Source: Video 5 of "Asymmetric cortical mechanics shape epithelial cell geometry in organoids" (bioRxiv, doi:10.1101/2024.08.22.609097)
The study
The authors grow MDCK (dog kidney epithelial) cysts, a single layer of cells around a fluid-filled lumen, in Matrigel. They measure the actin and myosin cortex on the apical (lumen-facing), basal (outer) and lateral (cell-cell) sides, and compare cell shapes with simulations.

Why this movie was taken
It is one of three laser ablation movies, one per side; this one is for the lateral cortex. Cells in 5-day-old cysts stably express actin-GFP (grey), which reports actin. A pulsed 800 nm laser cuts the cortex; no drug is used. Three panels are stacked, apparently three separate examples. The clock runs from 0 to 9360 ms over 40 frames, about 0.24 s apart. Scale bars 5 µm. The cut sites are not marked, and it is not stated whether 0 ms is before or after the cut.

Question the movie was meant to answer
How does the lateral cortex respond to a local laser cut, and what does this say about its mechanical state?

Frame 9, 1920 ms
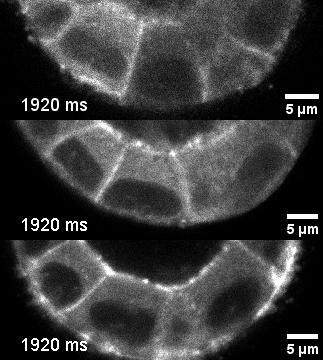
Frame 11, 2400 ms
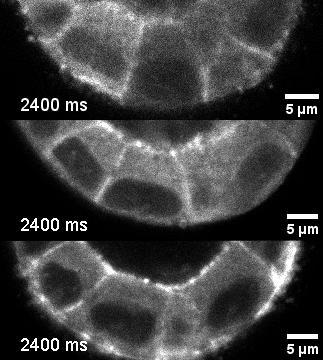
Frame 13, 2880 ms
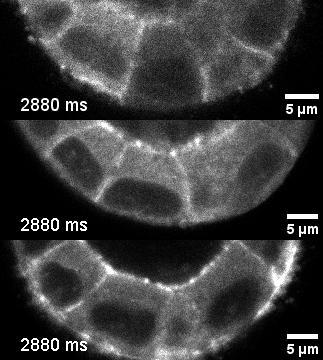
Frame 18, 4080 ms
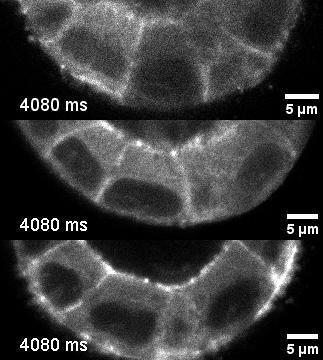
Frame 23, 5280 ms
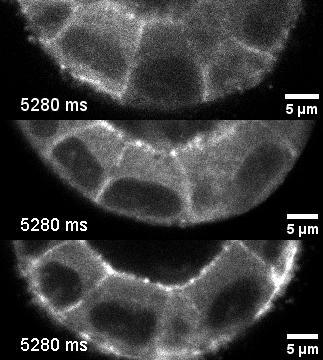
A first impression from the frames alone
Cutting the lateral cortex suddenly dents the adjacent nucleus, which rounds up again over about 4 s. The frames show a smooth nuclear outline through 1920 ms, then a notch at 2400 ms that persists at 2640-2880 ms, is about half gone by 4080 ms and has disappeared by about 6 s on the clock. The notes put the depth at about 0.35 µm. The nucleus changes more than the cell height does, and the dent outlasts any flash artefact. I infer either a pressure pulse or bubble from the laser, or sudden loss of a link or force balance between the lateral cortex, perinuclear cytoskeleton and nucleus. The slow return resembles viscoelastic relaxation. The nuclei beside the middle cut show no comparable notch, so distance, cut energy or local coupling probably matters.

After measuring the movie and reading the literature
Laser cut followed by brief nuclear dent, once
In one of three examples, cutting the side wall between two kidney cells was followed within a quarter second by a 0.4 µm dent in one cell's nuclear outline, about 6 µm from the cut, which rounded out again over about four seconds; why is untested.

The tests that would identify a cause (envelope marker in 3D, off-cortex shots, link disruption) cannot be run here, and the dent occurs in only 1 of 3 lateral cuts. What follows is one event.

When the lateral wall is cut in the bottom panel, the nucleus of the left cell changes outline. Gap and dent appear together in frame 11. The dent is 0.41 µm deep against a pre-cut scatter of 0.04 µm; three measures agree. Half is gone in about 1.4 s and 90% in 3.6 s. The notch fills only to cytoplasm level, so it is not actin gathering at the nucleus. Duration and null steps rule out noise or a flash.

The location was misdescribed. The dent is 6 µm from the cut centre and about 100° round from the wound direction. No notch is visible on the face towards the wound, which makes a simple outward pressure push less likely. That comparison is weak, because the cut removed the bright cortex beside this face and my measures there disagree in sign.

The apical vertex jumps 0.16 µm lumenward and stays; the basal edge does not move. Cytoplasmic pattern on the apical side changes abruptly, while a basal region and a distant nucleus do not, so the whole cyst did not shift focus. I prefer, at about 50%, that recoil rearranged the cell interior and loaded one nuclear face. Against it: the vertex shift persists while the dent recovers; nuclear texture also changes and nuclear section area falls 5%, which a local roll would explain; and the neighbour's nuclear top edge shifted by 0.25 µm in one measure but did not stand out in another. Laser effects (25%) and local tilt (20%) stay open.

No comparable recovering notch is seen in the other two lateral cuts or in 7 apical or basal panels, though many outlines were only partly measurable and two basal panels were cut outside the window tested. Several nuclei show lasting edge shifts.

The paper's ablation figures, Fig. 5 and Supp. Fig. 4, plot gap width and recoil velocity; no passage found treats nuclear shape after a cut. Nearest known: cutting a tensed cable in fly leg moves the nucleus, and nuclei, including in MDCK, dent reversibly around posts. What is left as new is a single recovering dent after a lateral cut, of modest interest until repeated.

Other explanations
1) Laser pressure, bubble or heat (about 25%). For: instantaneous onset; no off-cortex control shot. Against: the notch is 6 µm away and about 100° round, with none visible on the near face (about 1.4 µm from the cut), but that face is poorly measurable; no bubble seen; none of 7 apical or basal panels shows a recovering notch. 2) Local tilt or roll of a lobed nucleus in a single plane (about 20%). For: existing fold near 150°, area -5% and recovery, interior texture change. Against: basal region r 0.999 and distant nucleus r 0.996 exclude a cyst-wide focus jump, but not a local roll. 3) Release of a specific cortex-nucleus link: a subset of the 50% reading, about 8%; no marker or perturbation. 4) Noise, scan glitch, splice or flash (<2%): duration, null steps, no repeated frames. 5) Actin build-up at the nucleus or envelope rupture (<5%): notch no brighter than cytoplasm, nuclear interior does not fill.

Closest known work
Nearest opened: PMC6658619 (passages), fly leg: cutting an apico-basal myosin cable moves the nucleus basally 0.6 ± 0.14 µm (9 of 16), and the apical surface recoils (13 of 14; control lateral cuts 3 of 17). Same: cut transmits to apex and nucleus within seconds. Differs: apoptotic cells, a cable, translation and not a recovering dent. PMC9376816 (passages): transient local nuclear invaginations around microposts, MDCK-II included; no ablation. PMC7175345: opened, keyword search returned no match, so not used. PMC10786458: abstract only. Left as new: one recovering nuclear dent after a lateral cut in a cyst; 10 searches found no report of that.

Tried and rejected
A fixed-threshold survey gave shifts of -0.1 to -0.2 µm in unrelated nuclei from brightness changes; replaced by a gain-normalised, median-subtracted one. There, other nuclei still reach: P1 left -0.14 (late -0.25), P3 centre -0.16 (late -0.25), apical-cut cell -0.26 (late -0.34), basal-cut cells -0.17 (late -0.13) and -0.52 (late -0.38). These persist, unlike the dent, and those near cut cortex are confounded by its removal or movement. In the middle panel the two adjacent nuclei gave 5 and 0 rays, so their lack of a notch rests on outline overlay and difference map. Wound-face values disagree in sign and are not used. An exponential fit to vertex motion failed.

